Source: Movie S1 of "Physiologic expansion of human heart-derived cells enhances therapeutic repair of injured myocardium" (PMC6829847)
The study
The authors plate minced pieces of human heart tissue on fibronectin-coated cultureware and collect the explant-derived cells (EDCs) that come out of them, in up to several enzymatic harvests. They compare serum-containing with serum-free, xeno-free medium, and a standard clean room with an enclosed facility held continuously at 5% oxygen, 37 °C and 80% relative humidity ("Phys Env"), and test the cells in vitro and in infarcted mice.

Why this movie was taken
It belongs to the setting up of the Phys Env protocol. It is a time-lapse of plated tissue and EDCs after the first enzymatic collection, following 1 week of culture in Phys Env; the plate was not re-coated with fibronectin after that collection. Single greyscale panel that looks like transmitted light, with no fluorescent marker mentioned. Frame interval, total duration and scale are not given, and no clock or scale bar is visible in the first and last frames.

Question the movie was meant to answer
How do the cells and the plated tissue behave over time after the first collection when the surface is not re-coated?

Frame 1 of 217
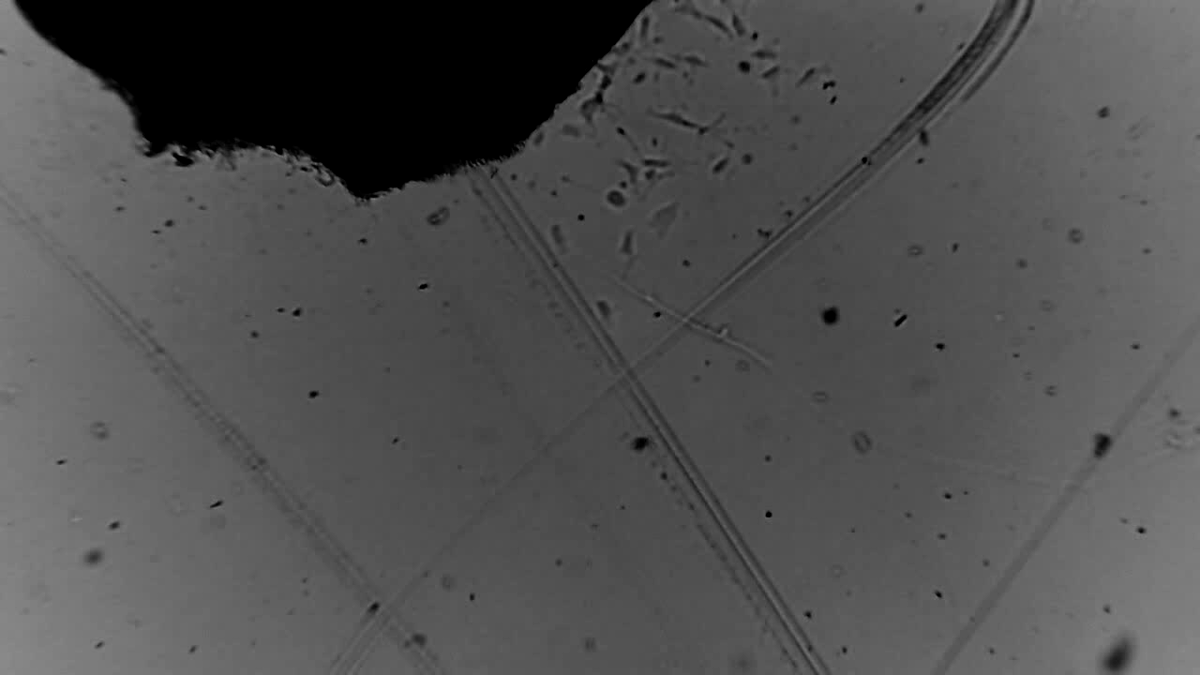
A fragment of human heart tissue acts here as a source of explant-derived cells, a mixed, largely stromal population that in other work crawls out of the cut edge onto the dish. Such cells grip fibronectin through integrins and pull themselves forward with actomyosin, and the tissue itself stays anchored largely through its adhesions and the cells bridging its margin to the plastic. The enzymatic harvest cuts these attachments and probably strips some of the fibronectin coat. Because the coat was not renewed, the movie tests whether what remains, plus matrix the cells deposit themselves, can hold the tissue and support fresh outgrowth.

At the start, the fragment is too thick to transmit light, so its interior cannot be judged. Outgrowth is sparse and one-sided: a few dozen spindle-shaped or branched cells lie along one flank, several with extended processes, so they are attached and polarised. A few rounder bodies among them may be loosely attached, dividing or dying cells. The rest of the margin and the distant surface, including the close-up, carry almost no spread cells, only particles and grooves in the plastic. Whether the flank cells survived the harvest or emerged afterwards cannot be told from one frame.

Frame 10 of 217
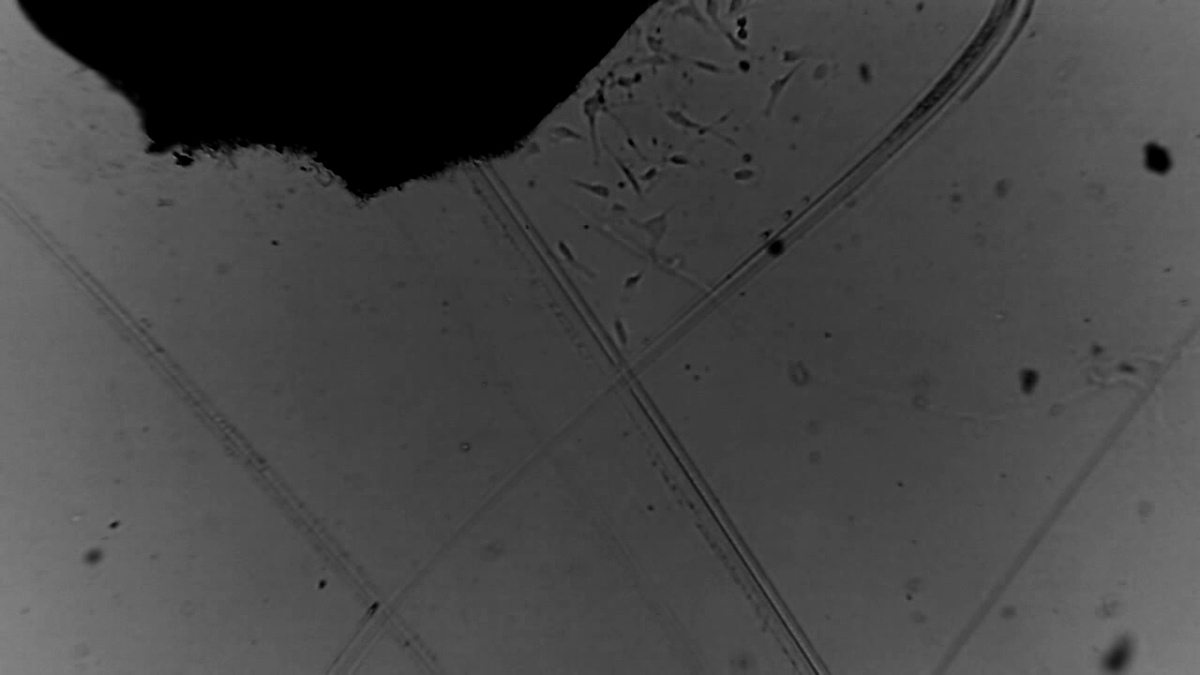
The explant-derived cells on the flank are alive, motile and apparently dividing, so what is left of the coat, probably with matrix they secrete themselves, still supports adhesion and traction. A round body among them became a tight pair, and spindle-shaped cells then lay in its place. Nearer the tissue another rounded cell has just become a doublet. This sequence fits mitosis: cells loosen their adhesions and round up, and the daughters must grip again to spread. Without a nuclear marker, division is inferred. It suggests at least some of the round bodies noted earlier were dividing, not dying.

Neighbouring cells lengthen, branch and shift position, while the outermost ones edge away from the tissue; one moves along a groove, possibly by contact guidance. The front gains little ground. The fragment's margin holds its place and the rest of it stays bare, so the tissue remains anchored for now. Many particles elsewhere drift or disappear, which marks them as loose material, not attached cells.

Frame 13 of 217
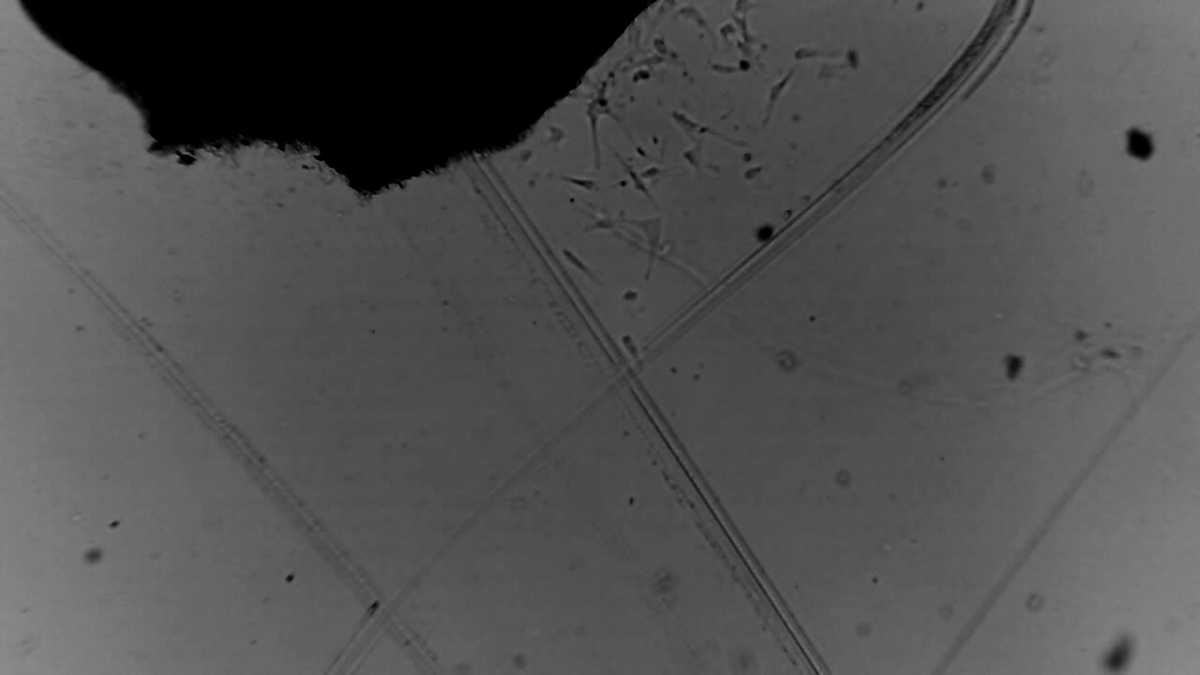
The flank cells keep remodelling their adhesions and cytoskeleton, and the proposed division near the tissue now has a likely outcome: the tight doublet is gone and spread, elongated cells lie in its place. This supports mitosis followed by daughters re-gripping the surface, so the un-recoated surface still allows attachment after rounding, at least there.

Further out, a branched cell extends a long process, an oval cell becomes more angular, and the leading cell advances slightly along its groove. One spindle-shaped cell has instead rounded up; it could be entering mitosis, retracting between steps or losing adhesion, and later frames must decide. An outer cell appears to stretch sideways, but a loose body has drifted against its tip and exaggerates its length.

Scattered dark bodies and the fibrous clump far from the tissue shift together in one direction, as expected for unattached material carried by the medium. The fragment does not follow them. Its lower tip and the flank beside it instead draw in slightly, so the tissue is still attached but its margin is not rigid, and most of that margin still shows no outgrowth.

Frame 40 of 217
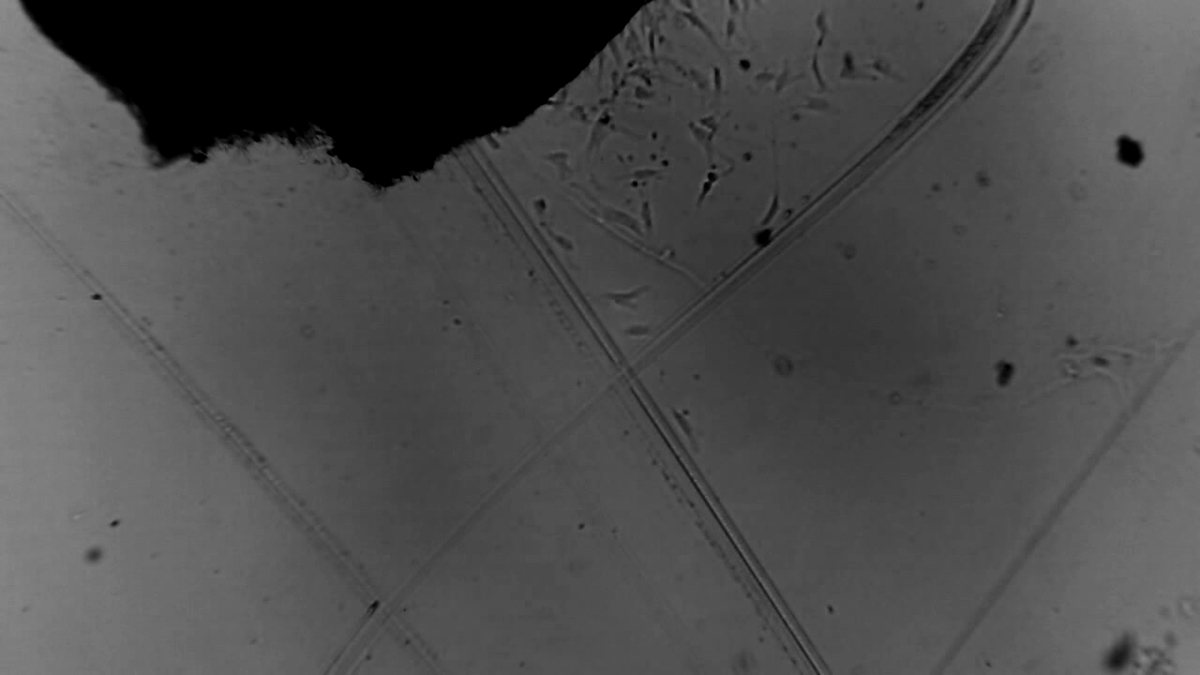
The explant-derived cells now gain ground, so the un-recoated surface supports migration as well as attachment. The leading cell follows its groove past the crossing with a second groove, a steady advance that favours contact guidance, and spread cells occupy the surface behind it. Another elongated cell crawls away from the tissue to the next groove, trailing a long process. The outer cell that had rounded up does not divide: it flattens again, sends a process toward the crossing and stays just inside it as one spread cell, so that rounding was a transient loss of spreading. Late in the interval a branched cell between these grooves retracts most of its arms, becomes a sphere and then an elongated pair, a likely mitosis.

Spindle-shaped cells also look more crowded against the flank, from new outgrowth, division or uncovering, because the fragment itself withdraws. Its lower tip and the flank beside it draw back by up to about the length of an oval cell, exposing more of the groove that runs up to them, while the ragged corner shifts slightly toward the outgrowth. Edges moving inward together fit contraction of the tissue or weakening marginal attachment better than a pull by the flank cells, which should draw this edge outward. The bare edge still shows no outgrowth.

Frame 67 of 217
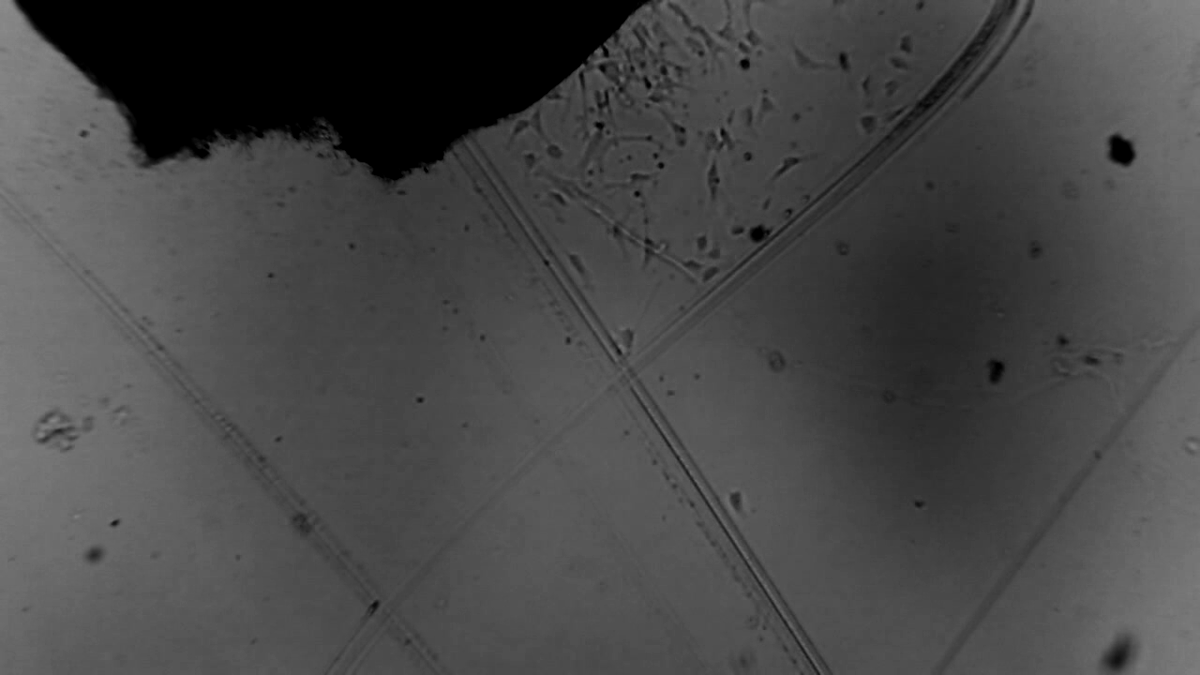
The explant-derived cells are expanding by division and migration together, so the un-recoated surface keeps supporting the full cycle of rounding and re-gripping. The cell that appears to have reached the outer groove turns along it, shortens into an oval, becomes a tight round pair and leaves two small spread bodies: the clearest likely mitosis so far. A similar doublet nearer the tissue is also followed by spread cells. Crowding at the flank has increased, and more, smaller cells occupy its far side, probably from division plus new emigration, with some perhaps uncovered as the tissue draws back.

The leading cell still travels parallel to its groove, strengthening the case for contact guidance. Most others gather along the outer groove without crossing it, so it may act as a partial barrier.

The fragment keeps withdrawing on this side: its lower tip and flank retreat further from the outgrowth, and the ragged corner moves away from it too, reversing its earlier shift. All these edges move away from the flank cells, which weakens the idea of sustained pulling by them; tissue contraction, or a pull from a side outside the view, remains possible. The tissue is still attached, and its other edge shows no outgrowth.

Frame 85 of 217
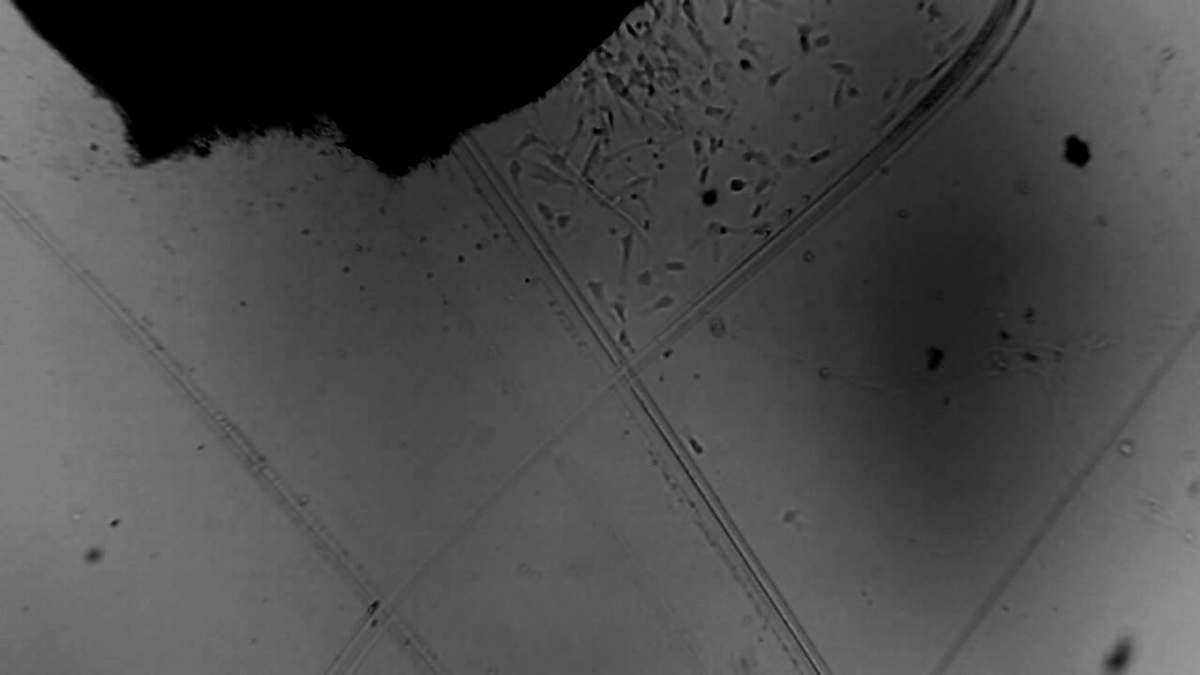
The explant-derived cells keep dividing and re-gripping the surface, now even at the far front, so the un-recoated plastic supports proliferation well away from the tissue. The leading cell rounds up into a tight doublet, and two spread cells soon replace it: probably the clearest mitosis yet. One daughter follows the groove back toward the crossing while the other crawls onto open surface. Division therefore appears to have reset the front cell's polarity, and the groove biases direction without dictating it, which qualifies the earlier contact-guidance reading.

A second cell, just inside the crossing, rounds, splits into a doublet and is followed by spread cells, while another doublet appears beside the outer groove. Several more spindle-shaped cells now occupy the corner between the grooves, by migration, division or both, yet most still do not cross the outer one.

The fragment shifts only slightly at its margin, so it remains anchored, and its bare edge still releases no recognisable outgrowth.

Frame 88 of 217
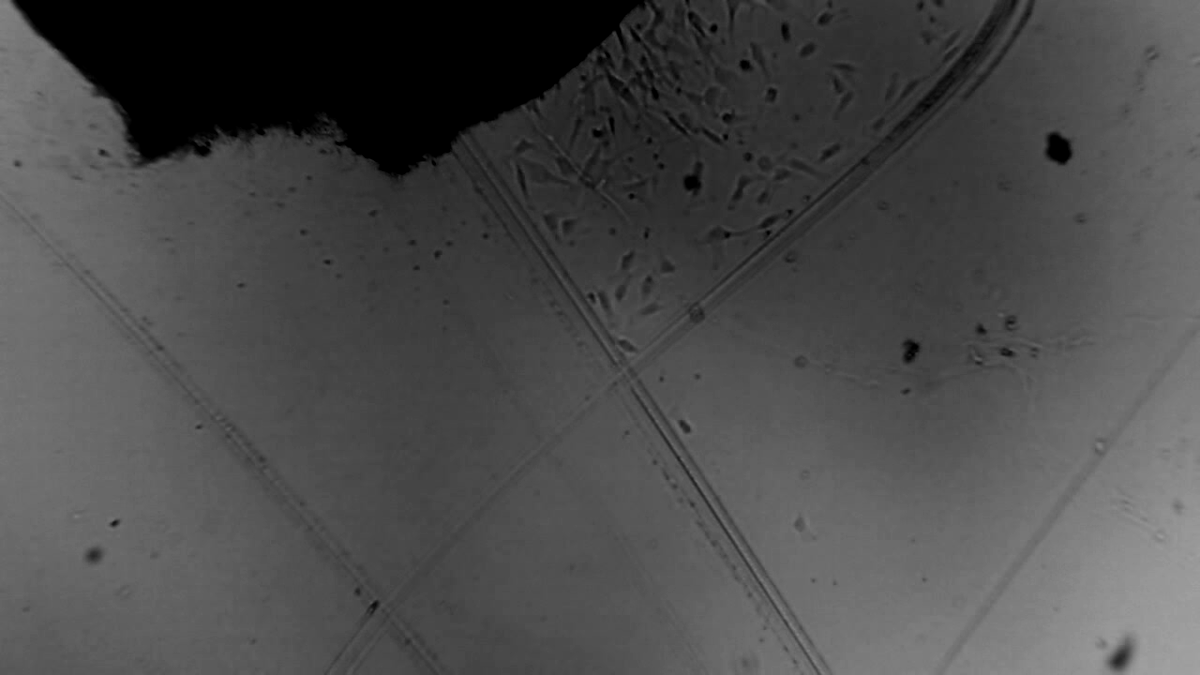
The explant-derived cells continue the same programme over this short interval. The two likely daughters of the leading cell move further apart: one keeps creeping along the groove toward the crossing, while the other edges a little further out onto open plastic. Both stay spread or elongated, so they have probably rebuilt adhesions and polarity independently after division, without the coat being renewed. In the corner between the grooves, a strongly rounded cell is gone and spread cells lie in its place, which would fit another division although no doublet is caught. Most other cells there only shift and turn, and most still stop at the outer groove.

The largest movement is passive. The fibrous strands and their dark bodies far from the tissue travel together, keeping their arrangement, and separate particles on both sides of the grooves drift the same way, as expected for loose material carried by the medium. The fragment does not follow, so its attachment still holds, and its bare edge shows no outgrowth. The flank cells look sharper, but the changed shading means this need not be new emigration.

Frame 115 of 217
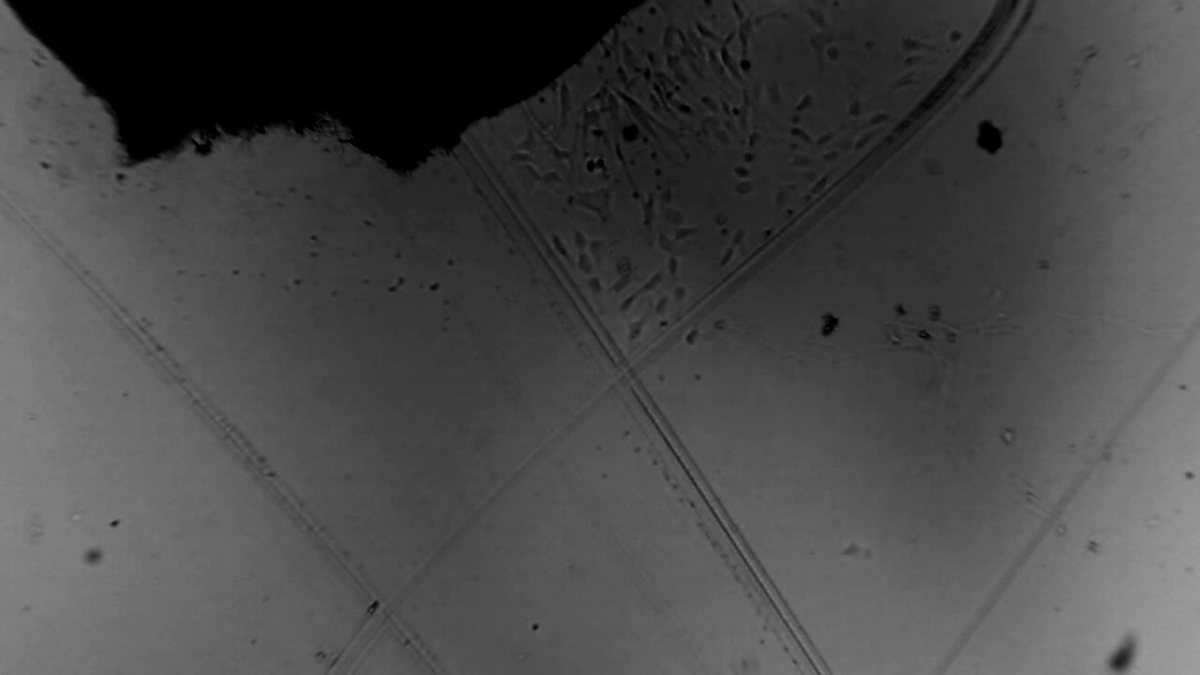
The explant-derived cells keep filling the corner between the grooves, so the un-recoated surface now supports a denser, multi-row population there, though most still stop at the outer groove. Several cells round up in turn, including a large one in mid-corner that is followed by a close pair, and a tight doublet now lies beneath the flank, so division probably contributes alongside migration.

The leading cell's two likely daughters keep diverging. One crawls back along its groove to the crossing, then turns along the far side of the outer groove, where a second, rounder body lies beside it; this could be another cell or loose material. Its turn supports contact guidance. The other moves further onto open plastic and remains spread, so attachment does not depend on a groove or close neighbours.

The large dark body among the flank cells drifts with the distant clumps, so it is probably loose material. The fragment's ragged corner shifts slightly away from the outgrowth while its flank edge now almost holds, consistent with deformation of still-attached tissue that is slowing on this side. Its bare edge shows only particles.

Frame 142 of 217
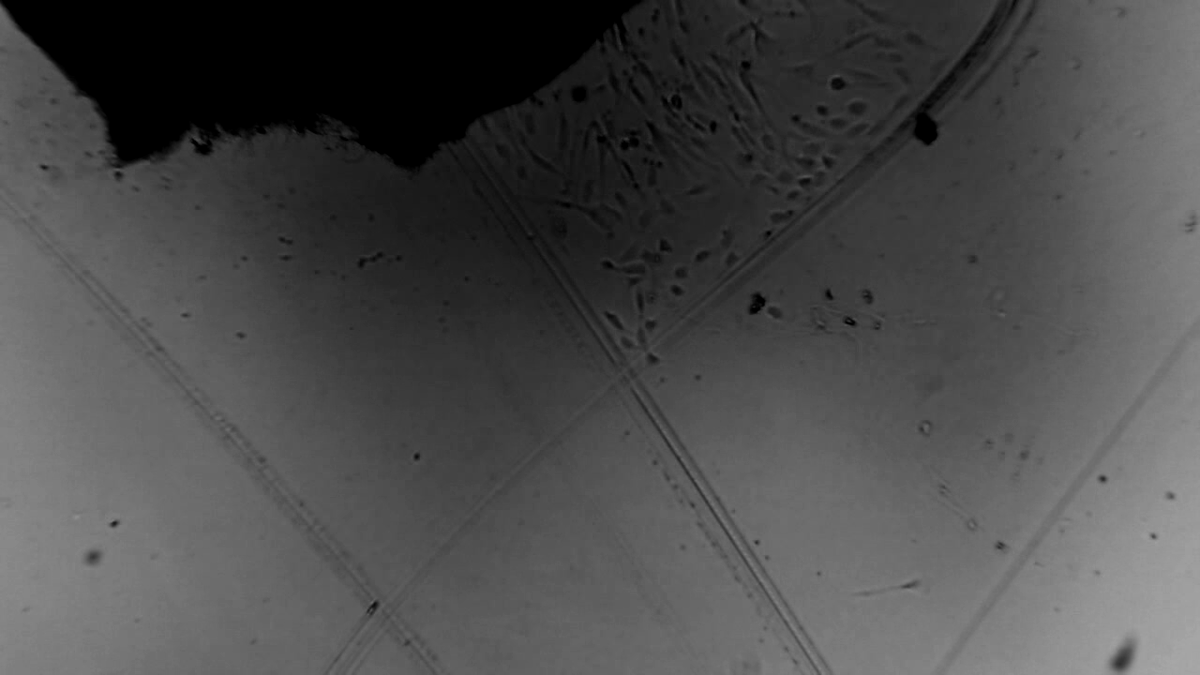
The explant-derived cells keep cycling and repopulating the corner between the grooves. Two cells there round up together, one beside the inner groove and one deeper in; both become tight doublets and then spread bodies. Soon afterwards a third, just inside the crossing, stays round for a while, splits and leaves small spread cells. These complete sequences of rounding, splitting and re-gripping fit three mitoses, and a further doublet near the tissue closes the interval. Small oval cells now crowd along the inner side of the outer groove, one lying at its edge by the crossing, so it remains a partial barrier.

The daughter on open plastic crawls further out and stretches into a spindle with a long, thin process, showing strong polarity without neighbours or a groove. Its sister leaves the far side of the outer groove and crawls away from the crossing onto open plastic as well, passing a drifting clump that moves the opposite way, so its movement is active.

The fragment's lower tip shifts slightly toward the outgrowth while its ragged corner shifts the opposite way, suggesting local deformation rather than detachment. Its bare edge still releases no recognisable cells; the chain of particles below it drifts.

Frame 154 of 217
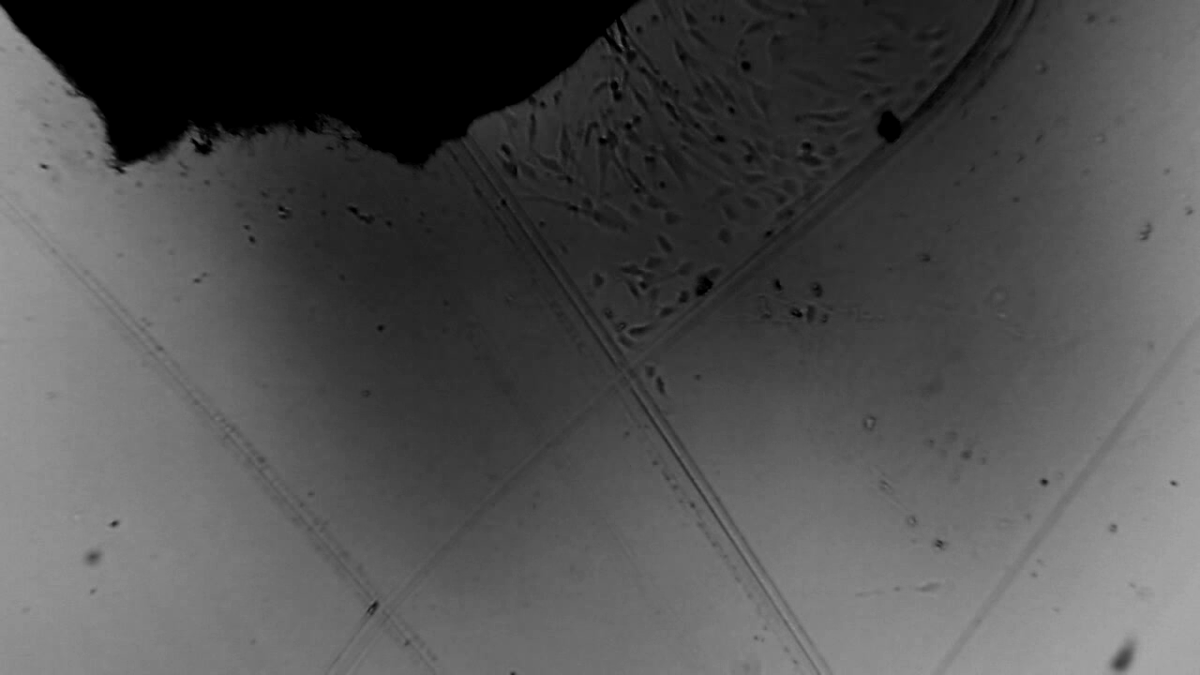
The explant-derived cells now breach the partial barrier: two cells pass the outer groove at the crossing in single file. The one that lay at the groove's edge moves out first, an elongated cell follows directly behind it, and both end beyond it along the continuation of the inner groove. This makes successive crossing more likely than one cell that crossed and then divided. Just inside, an elongated cell lies along the outer groove, again consistent with contact guidance.

Behind them, a tight, dark cluster appears briefly in the corner and small branched cells then occupy its place, while the strongly rounded cell farther along the groove is replaced by spread cells. Both sequences suggest mitosis and re-gripping, though drifting debris could mimic the cluster.

The leading cell's two likely daughters both stay out on open plastic. The one farther out creeps slightly outward and looks fainter, perhaps flatter, though contrast shifts too; its sister passes through the drifting strands and keeps going outward. Large dark bodies drift over the groove unhindered, confirming they are loose. The fragment remains anchored, its bare edge still without outgrowth.

